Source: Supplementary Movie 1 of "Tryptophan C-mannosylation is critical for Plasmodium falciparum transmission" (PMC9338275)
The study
The authors delete the DPY19 gene and compare mutant with parental NF54 parasites through the life cycle. Here they film live sexual-stage parasites (gametocytes), which develop inside human red blood cells and are triggered to form gametes when activated.

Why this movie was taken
It is a control recording of the parental NF54 line, following a male gametocyte (microgametocyte) in 3D over time by lattice light-sheet microscopy. Purified stage V gametocytes were kept at 37 °C, then put in activating ookinete medium and imaged immediately at 23 °C. After a title card, the last frame shows two 3D-rendered panels: left, cell membranes (Di-4-ANEPPDHQ, cyan/blue); right, tubulin (SPY650-tubulin, orange). A clock (h:min:s) is printed between them, reading 0:24:53 in the last frame. The methods give one volume per second; the movie's frame interval and scale are not stated.

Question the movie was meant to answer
After activation, how do the male parasite's shape and microtubules and the surrounding red cell membrane change, if at all, and when?

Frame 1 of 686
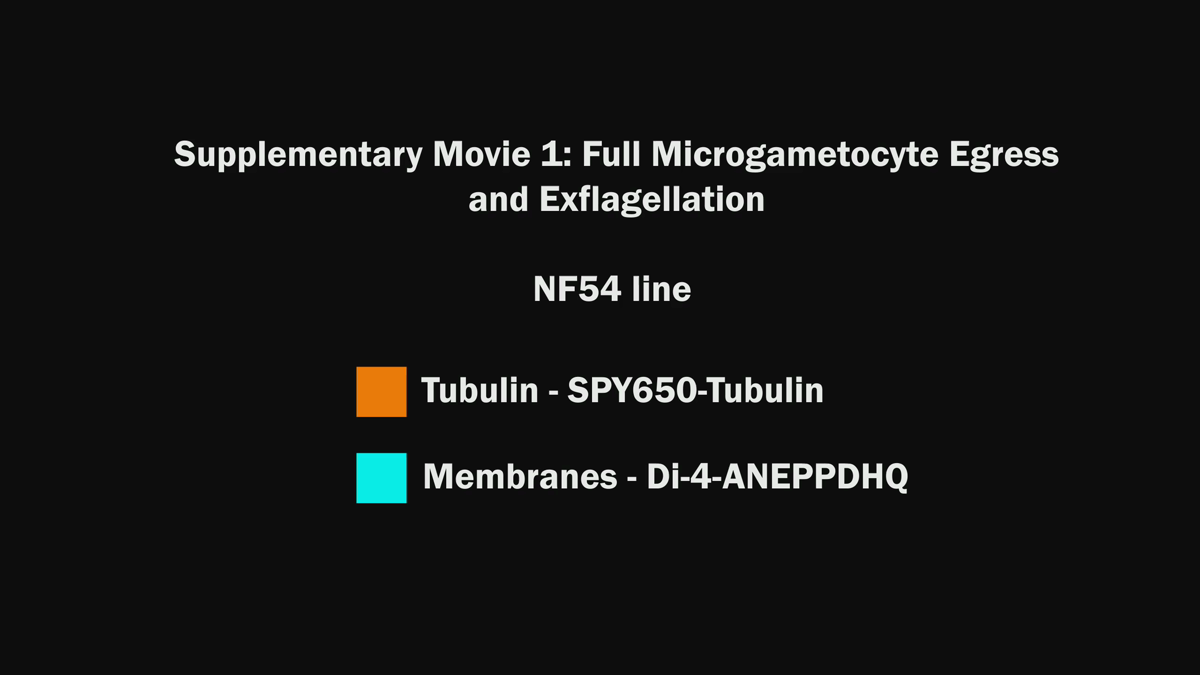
The system is a male *Plasmodium falciparum* gametocyte, a sexual-stage parasite living inside a human red blood cell and enclosed by a parasitophorous vacuole. From other work, the mature stage V cell is a crescent, held in shape by an inner membrane complex and a cage of subpellicular microtubules, and it waits arrested until a mosquito takes it up. A drop in temperature, a rise in pH and xanthurenic acid then raise cGMP and calcium. The male rounds up, replicates its genome three times and assembles axonemes in its cytoplasm. It breaks the vacuole membrane and then the red cell membrane, and finally releases up to eight flagellated microgametes, typically within 15 to 25 minutes.

Ookinete medium and the shift from 37 to 23 °C supply this trigger. SPY650-tubulin should report the cage being dismantled and axonemes being built, while Di-4-ANEPPDHQ should report the parasite and host membranes. The parental NF54 line sets the normal timing against which parasites lacking DPY19 can be judged.

No cell is visible yet: the title card only names the line, the two dyes and the expected egress and exflagellation. The parasite's starting shape and how far activation has progressed therefore remain to be seen.

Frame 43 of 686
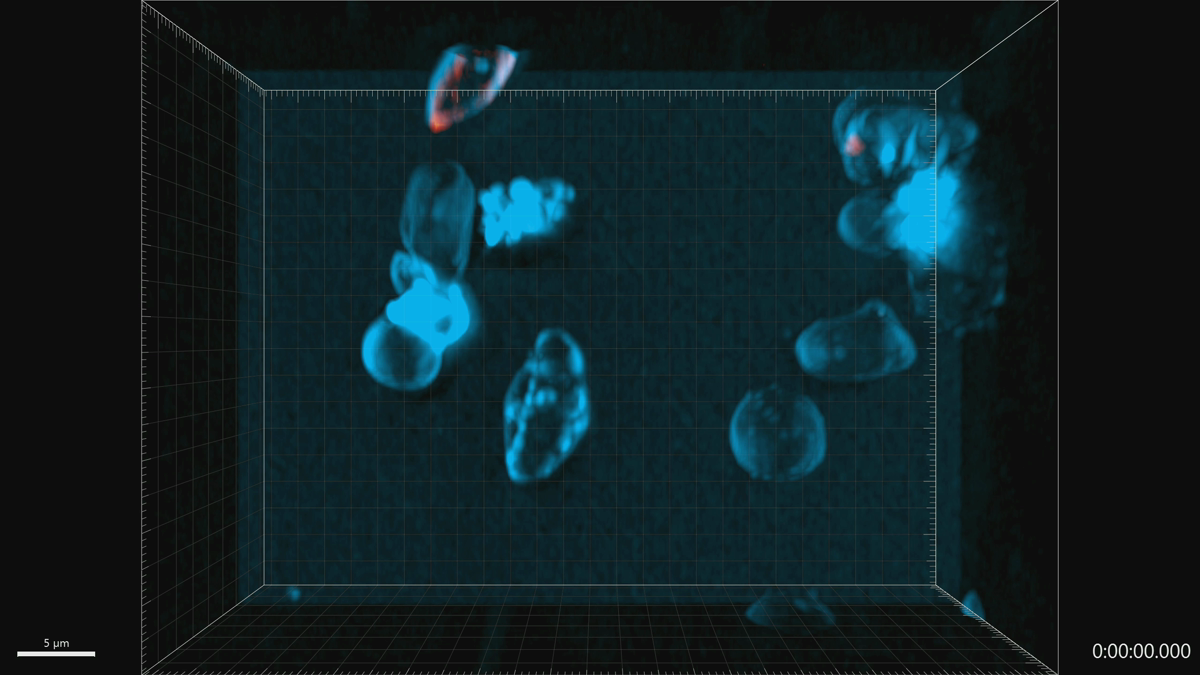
At the start of the recording, the gametocytes still look elongated, so the central parasite has not finished rounding up. It is a tapered cell roughly 10 µm long, with patchy Di-4-ANEPPDHQ signal along its edges and inside. The host and parasite membranes probably lie too close together to separate here, with a looser, dimmer lobe at one end that may be red cell membrane. It shows no detectable SPY650-tubulin signal. Its microtubule cage may already be largely gone, since in other work stage V gametocytes have begun to dismantle it (PMC8789139), or the taxane-type dye may not yet have got in; no axonemes can be seen.

A neighbouring pointed cell does carry SPY650-tubulin along its periphery and tip, which fits a persisting subpellicular cage. The smooth, dimmer round cells, about 6 µm across, are probably uninfected red cells, and the intense clumps probably membrane debris.

Which cell is the male is not yet certain. The clock zero marks the start of imaging, which follows activation by an unstated delay.

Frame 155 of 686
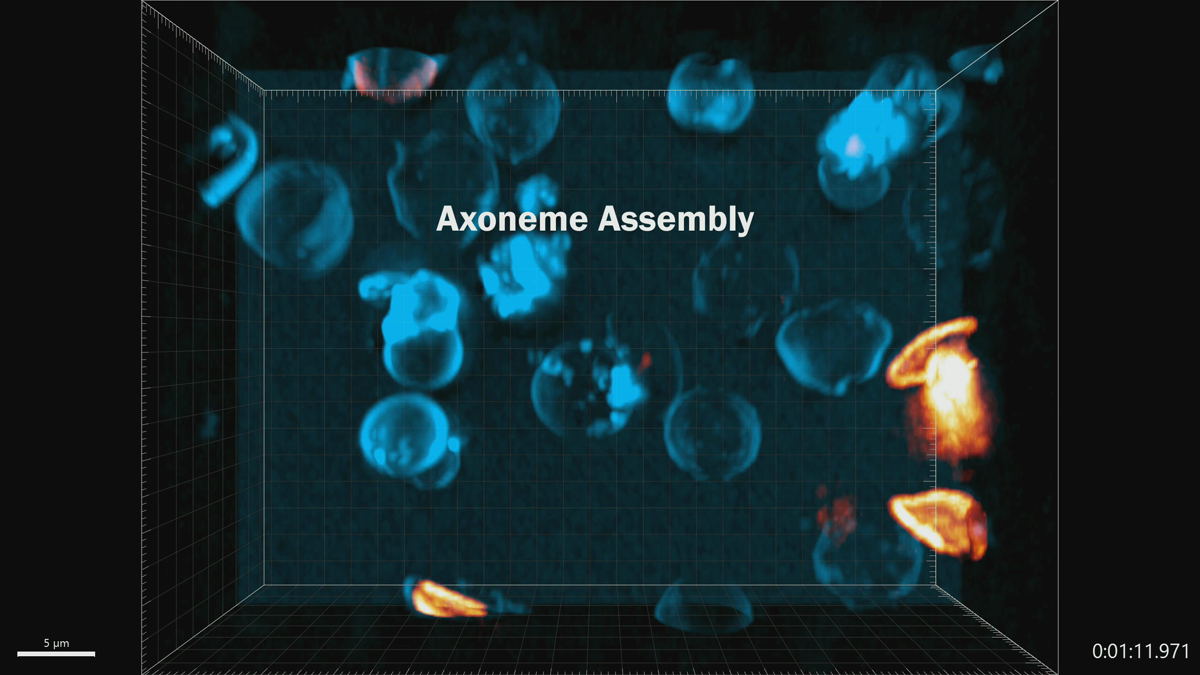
The male rounds up and then leaves its red cell, all within the first minute of recording, so the central cell is the one being followed. It is still tapered at about 30 s, a beaded sphere about 7 µm across by 0:48, and by 1:00 two bodies: the sphere, and beyond its Di-4-ANEPPDHQ-rich clump a second, dim body with a faint curved edge. The authors outline both together and mark full egress. The dim body is probably the parasite, squeezed out where the clump lies, and the sphere its abandoned red cell membrane, because the sphere keeps its size. In other work, *P. falciparum* males leave through a single pore after their vacuole has broken down (PMC8853644), so the beads may be vacuole fragments.

Although the authors now label axoneme assembly, the dim body carries only a rod-like patch of SPY650-tubulin about 1.5 µm long, clear by 1:12. It could be the first mitotic spindle, which tubulin dyes show 1-2 min after activation (PMC8853644), or clustered new axonemes. Gametocytes settling nearby keep pointed outlines strongly marked by tubulin, so the dye can reach intact cages. The male's lack of such outlines therefore probably means its cage is largely dismantled.

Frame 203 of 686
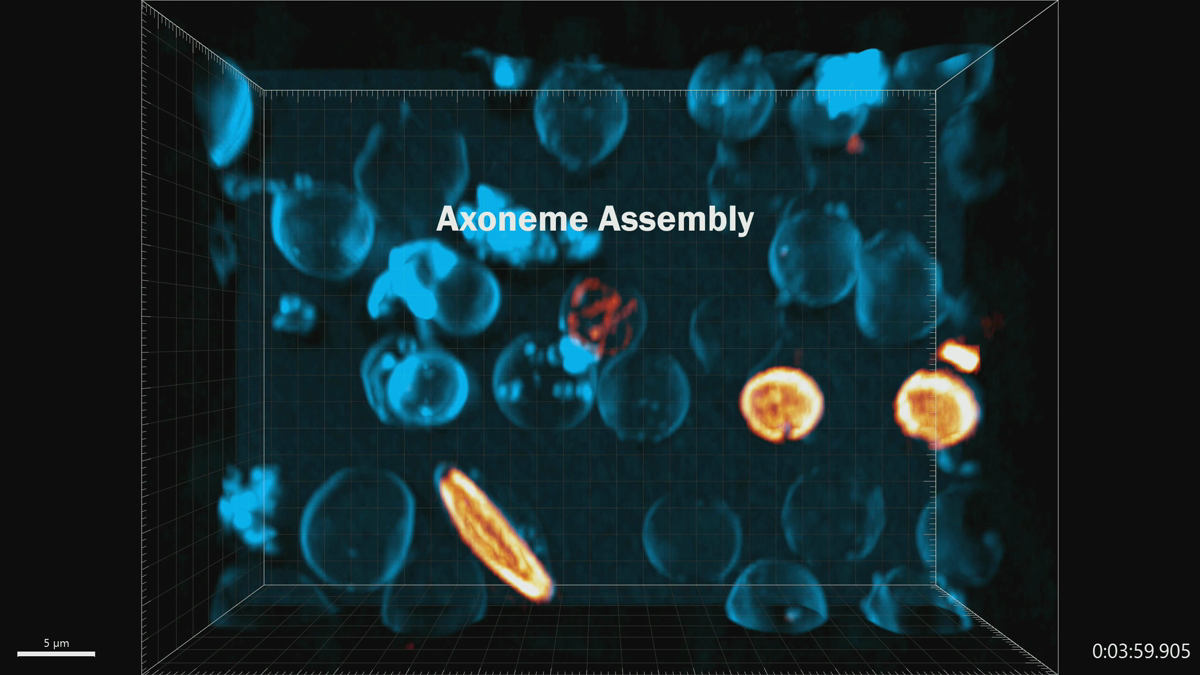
The male is now building axonemes in the dim body that left the red cell: SPY650-tubulin goes from a small rod-like patch to a few short strands by about 2:40, then to curved filaments looping through a body about 5 µm across by 4:00. The filaments probably grow from basal bodies and coil because each must fit inside the rounded cell; some early tubulin could also be mitotic spindle. Their number cannot be counted, and replication is not reported here. The beaded sphere beside the male, still about 7 µm across, is probably its abandoned red cell membrane.

Neighbouring gametocytes keep much stronger peripheral tubulin. One remains elongated at about 10 µm, while two others shorten, one from an oval to a roughly 5 µm disc by about 2:40 and one from a pointed cell to a disc by 4:00. That looks like rounding, although tipping may contribute. If so, rounding does not require complete loss of cortical tubulin. The neighbours' sex is unknown.

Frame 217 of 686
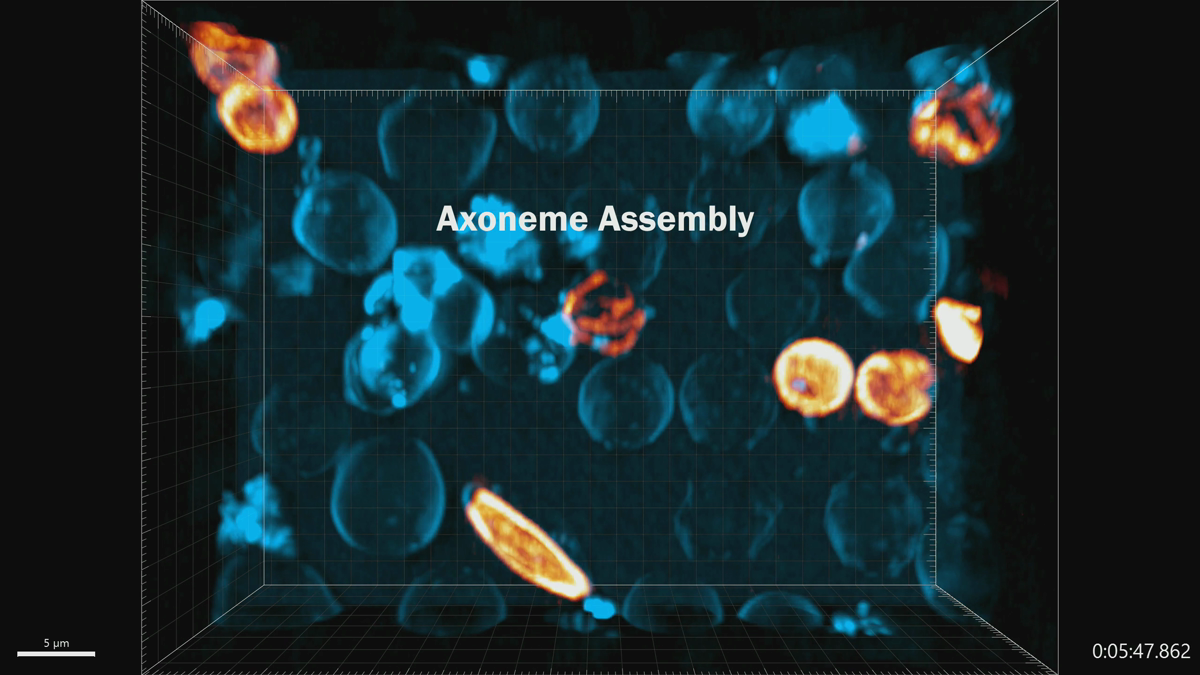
The male goes on assembling axonemes inside an almost unchanged round body. Its thin SPY650-tubulin strands at 4:00 become brighter, thicker curved bundles by 5:48, many running just beneath the cell edge and others still crossing the body at different angles. Tubulin is probably being added to growing axonemes that bend along the cortex because they soon outgrow a 5 µm cell; neighbouring axonemes may also be bundling. The male's tubulin signal nearly doubles while the elongated neighbour's stays level, which argues for real assembly rather than general dye uptake. No flagellum projects yet.

The beaded membrane beside it fades in places but keeps a round outline, with its Di-4-ANEPPDHQ-rich beads inside and the clump still touching the male, as expected of an abandoned red cell membrane that persists as a ghost.

Two rounded neighbours keep a tubulin-rich rim without resolvable axonemes, so they may be females or slower males, while the elongated gametocyte only turns. Another round cell settling in from about 5:18 carries thick internal tubulin bundles and may be a second male.

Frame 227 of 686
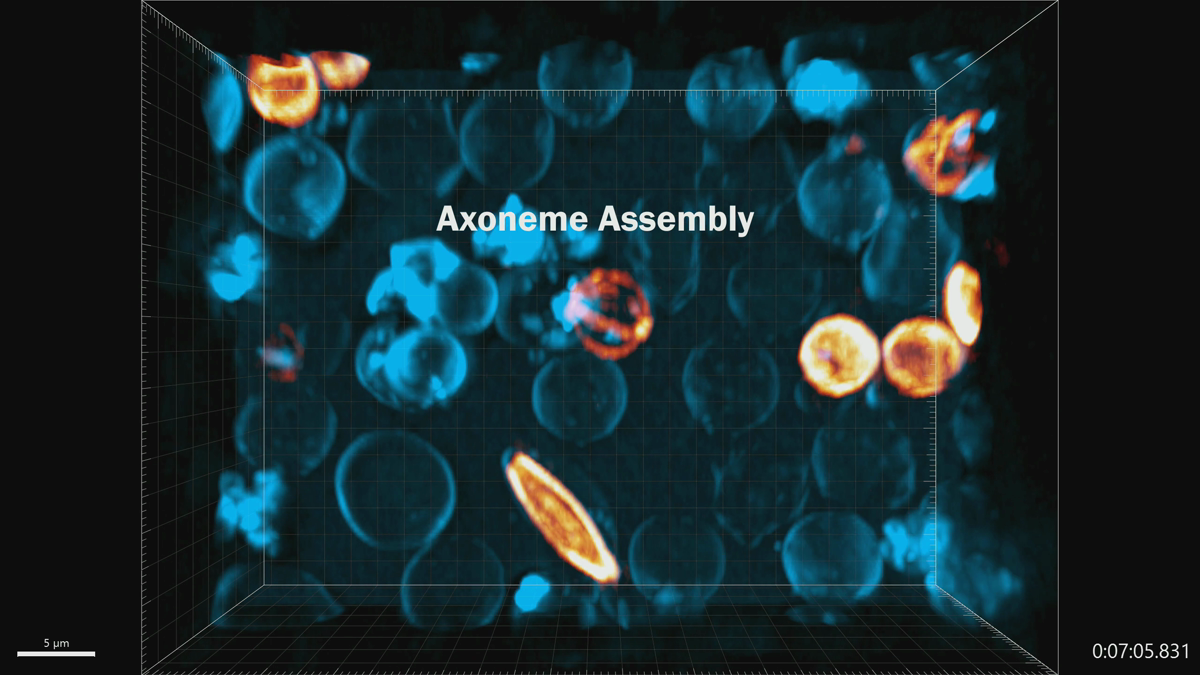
The male's axonemes change from a criss-crossed arrangement into hoops that run pole to pole. At 5:48 the SPY650-tubulin bundles still cross at different angles; by 6:18 they close round the cell edge, and by about 6:54 several arcs, including one thick band, converge on two bright poles, one beside the membrane clump and one opposite, a pattern that holds to 7:06. In other work axonemes reach about 14 µm (PMC8789139), close to the circumference of this 5 µm cell, so each would have to wrap around the cortex. In the rodent parasite they coil around the nucleus in both directions within one band (PMC10719364), which may be what gathers them here, though turning of the cell could also bring hoops into line. No flagellum projects.

The abandoned membrane beside it remains a round ghost with beads inside.

The elongated gametocyte still only turns, and the two round neighbours keep tubulin-rich rims without axonemes. The possible second male still carries thick bundles, so activation is evidently not uniform across these gametocytes.

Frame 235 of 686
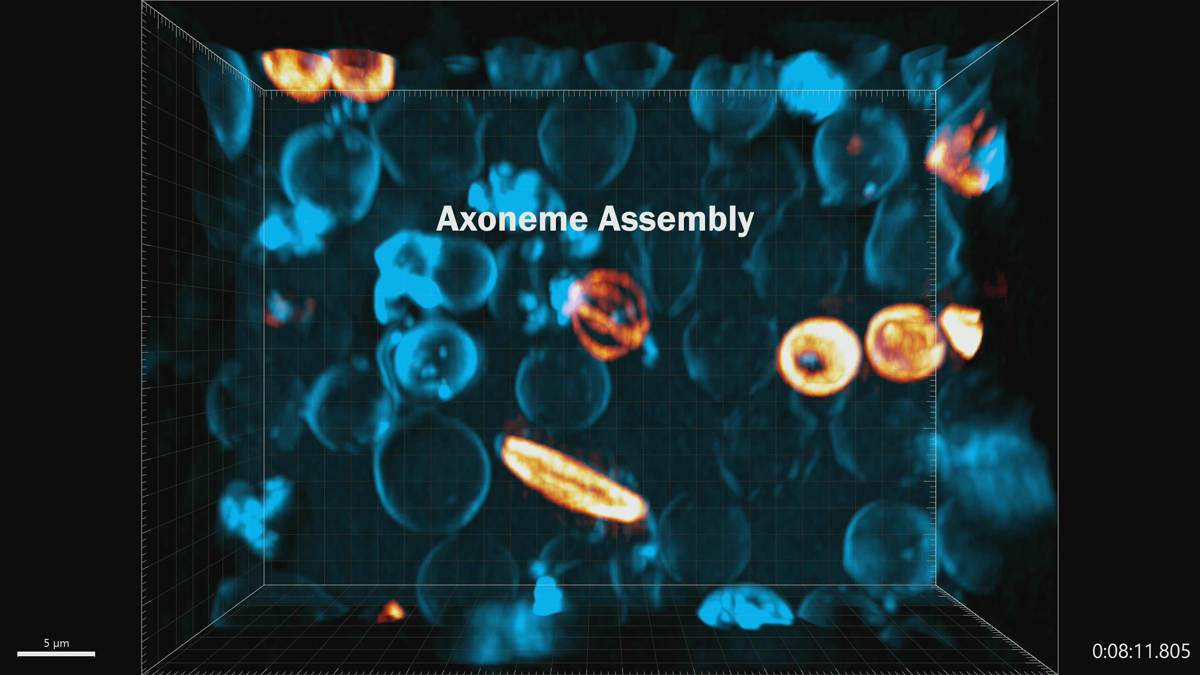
The male keeps its axonemes coiled beneath the cell surface and still holds them inside, so this minute looks like maturation rather than release. The SPY650-tubulin arcs stay arranged like meridians between the pole beside the membrane clump and the pole opposite, with a thick band crossing the body and slightly cleaner gaps between arcs by 8:12. Neighbouring axonemes have probably gathered into shared bundles; two converging ends mean that neither can be taken as the only site of basal bodies. The male's tubulin signal rises by roughly a tenth while the elongated neighbour's stays level, so slow growth probably continues. No arc beats or projects.

The possible second male also keeps its thick bundles, but it lies at the edge of the volume, so its changing outline is not evidence of flagella.

The elongated gametocyte turns without shortening, remaining about 10 µm long. One round neighbour shows a tubulin-poor pocket, perhaps its nucleus or another organelle turning into view, but still no axonemes. Axoneme building therefore remains restricted to particular cells.

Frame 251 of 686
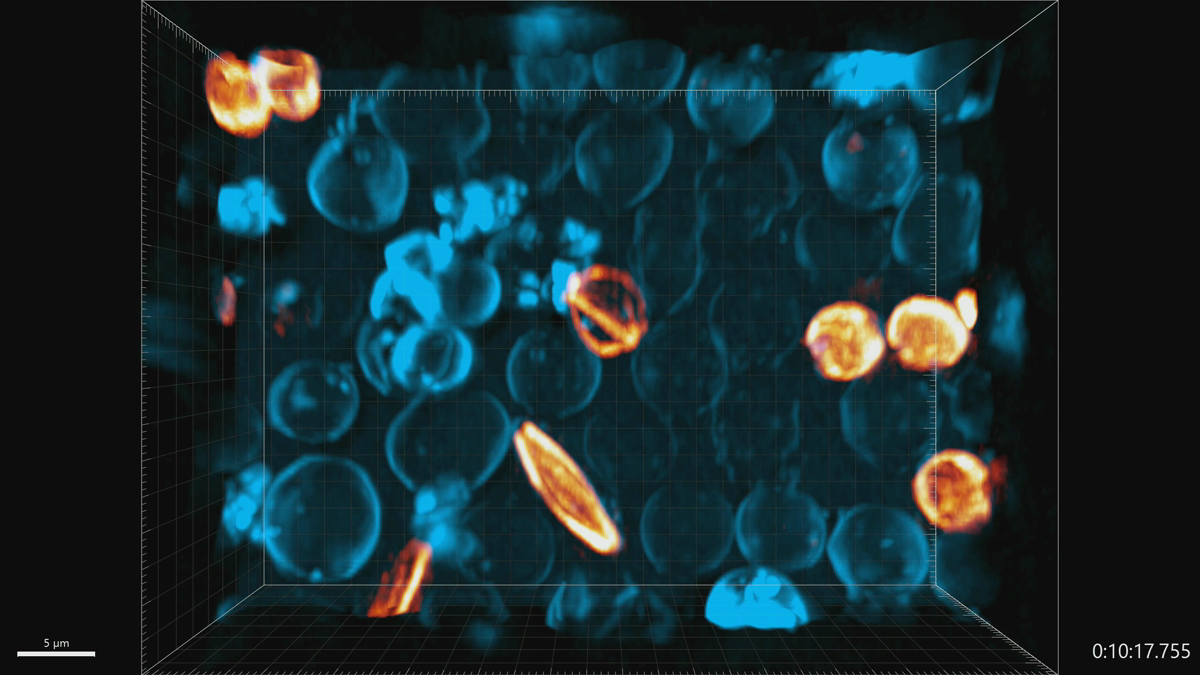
The male still holds its axonemes inside the cell, and their arrangement hardly changes for two minutes. The thick SPY650-tubulin band and the thinner meridians keep running between the same two poles to 10:18, so the bundles look stable rather than newly gathered. The cell slowly draws out along them, its tubulin outline going from nearly round to about 6.4 by 5.1 µm, as expected if stiff axonemes begin to press on the poles, although a slight turn could give the same change. The membrane clump stays attached. No arc visibly beats or projects, so the male has probably not yet switched on flagellar motility; whether replication is finished cannot be seen.

The round neighbour loses its tubulin-poor pocket by 9:00, most likely by turning, and still shows no clear axonemes. The elongated gametocyte swings round but stays about 10 µm long, so it has not rounded up after ten minutes. The possible second male drifts out of view, leaving its fate unknown. A dim tubulin arc beside a membrane clump at the volume's edge resembles the male's arrangement, but too little of that cell is visible to identify it.

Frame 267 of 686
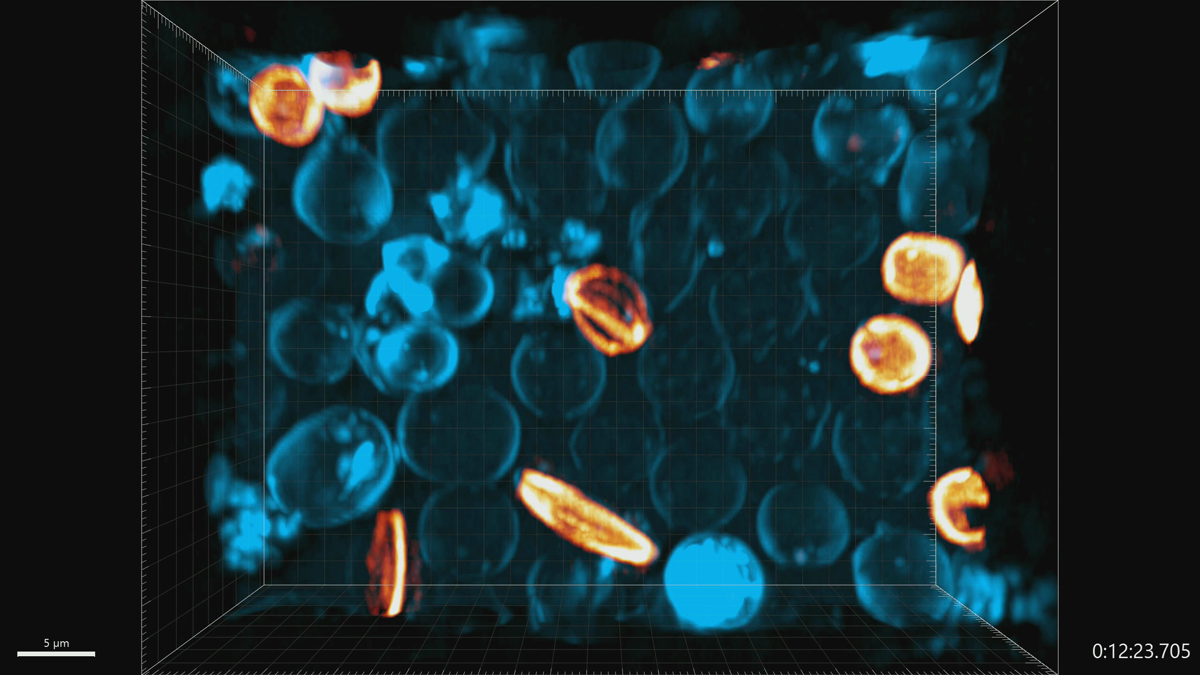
The male holds its axonemes coiled inside the cell for two more minutes, so it is still between assembly and release. The thick SPY650-tubulin band persists to 12:23 with thinner arcs beside it, as expected if the axonemes remain bundled along shared cortical paths. The cell goes on lengthening slightly along them, to about 6.5 by 4.7 µm, and its tubulin signal creeps up by roughly a tenth while the elongated neighbour's does not. The membrane clump stays attached, and no arc projects or visibly beats. Probably the axonemes are nearly built, stiffen the cell, and wait for the signal that starts motility, but completion of assembly or replication cannot be read here.

One round neighbour's tubulin-poor pocket returns, moving from its margin to face the viewer by 12:06, which supports my view that turning had hidden it. A similar gap appears in another round cell, so it may mark a nucleus or a break in the cortical tubulin. Neither shows clear axonemes. The elongated gametocyte only swings round, still about 10 µm long, and remains unresponsive in shape after twelve minutes.

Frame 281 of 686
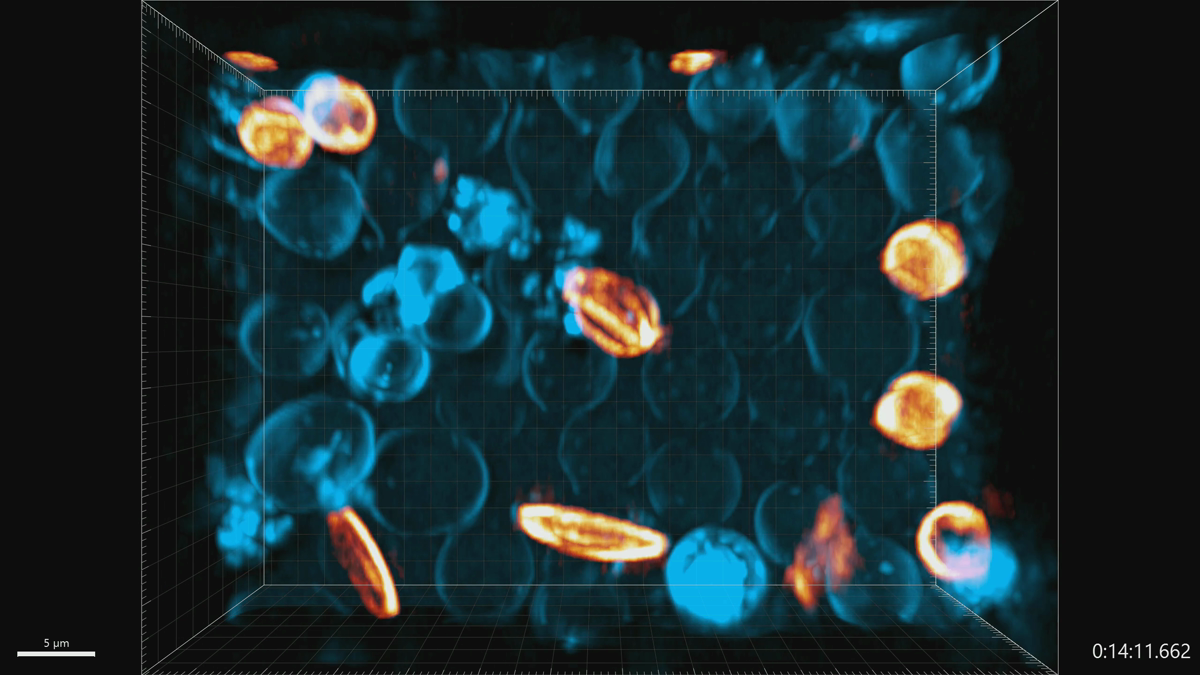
The male is no longer simply holding its axonemes: the slow lengthening of the cell along their path now speeds up. From about 13:11 its far pole, opposite the membrane clump, carries a small, dim SPY650-tubulin tuft that persists to 14:11, when the cell is a spindle about 7.5 by 4.7 µm. Stiff axonemes, perhaps beginning to slide or bend, are probably pressing against the cortex at both poles; turning alone would not explain the tuft. The tubulin signal also climbs faster, by more than a third within two minutes, while the elongated neighbour's stays level, so late assembly or closer packing probably continues. No flagellum yet extends free, and several bands remain distinct between the two poles where they converge.

An irregular, blurred tubulin mass appears near the intensely membrane-stained cell by 13:59 and changes outline within 12 s. It is probably a gametocyte drifting in, blurred by moving during volume acquisition; no individual flagellum is resolved in it.

The round neighbours only shift and turn, and the elongated gametocyte stays about 10 µm long.

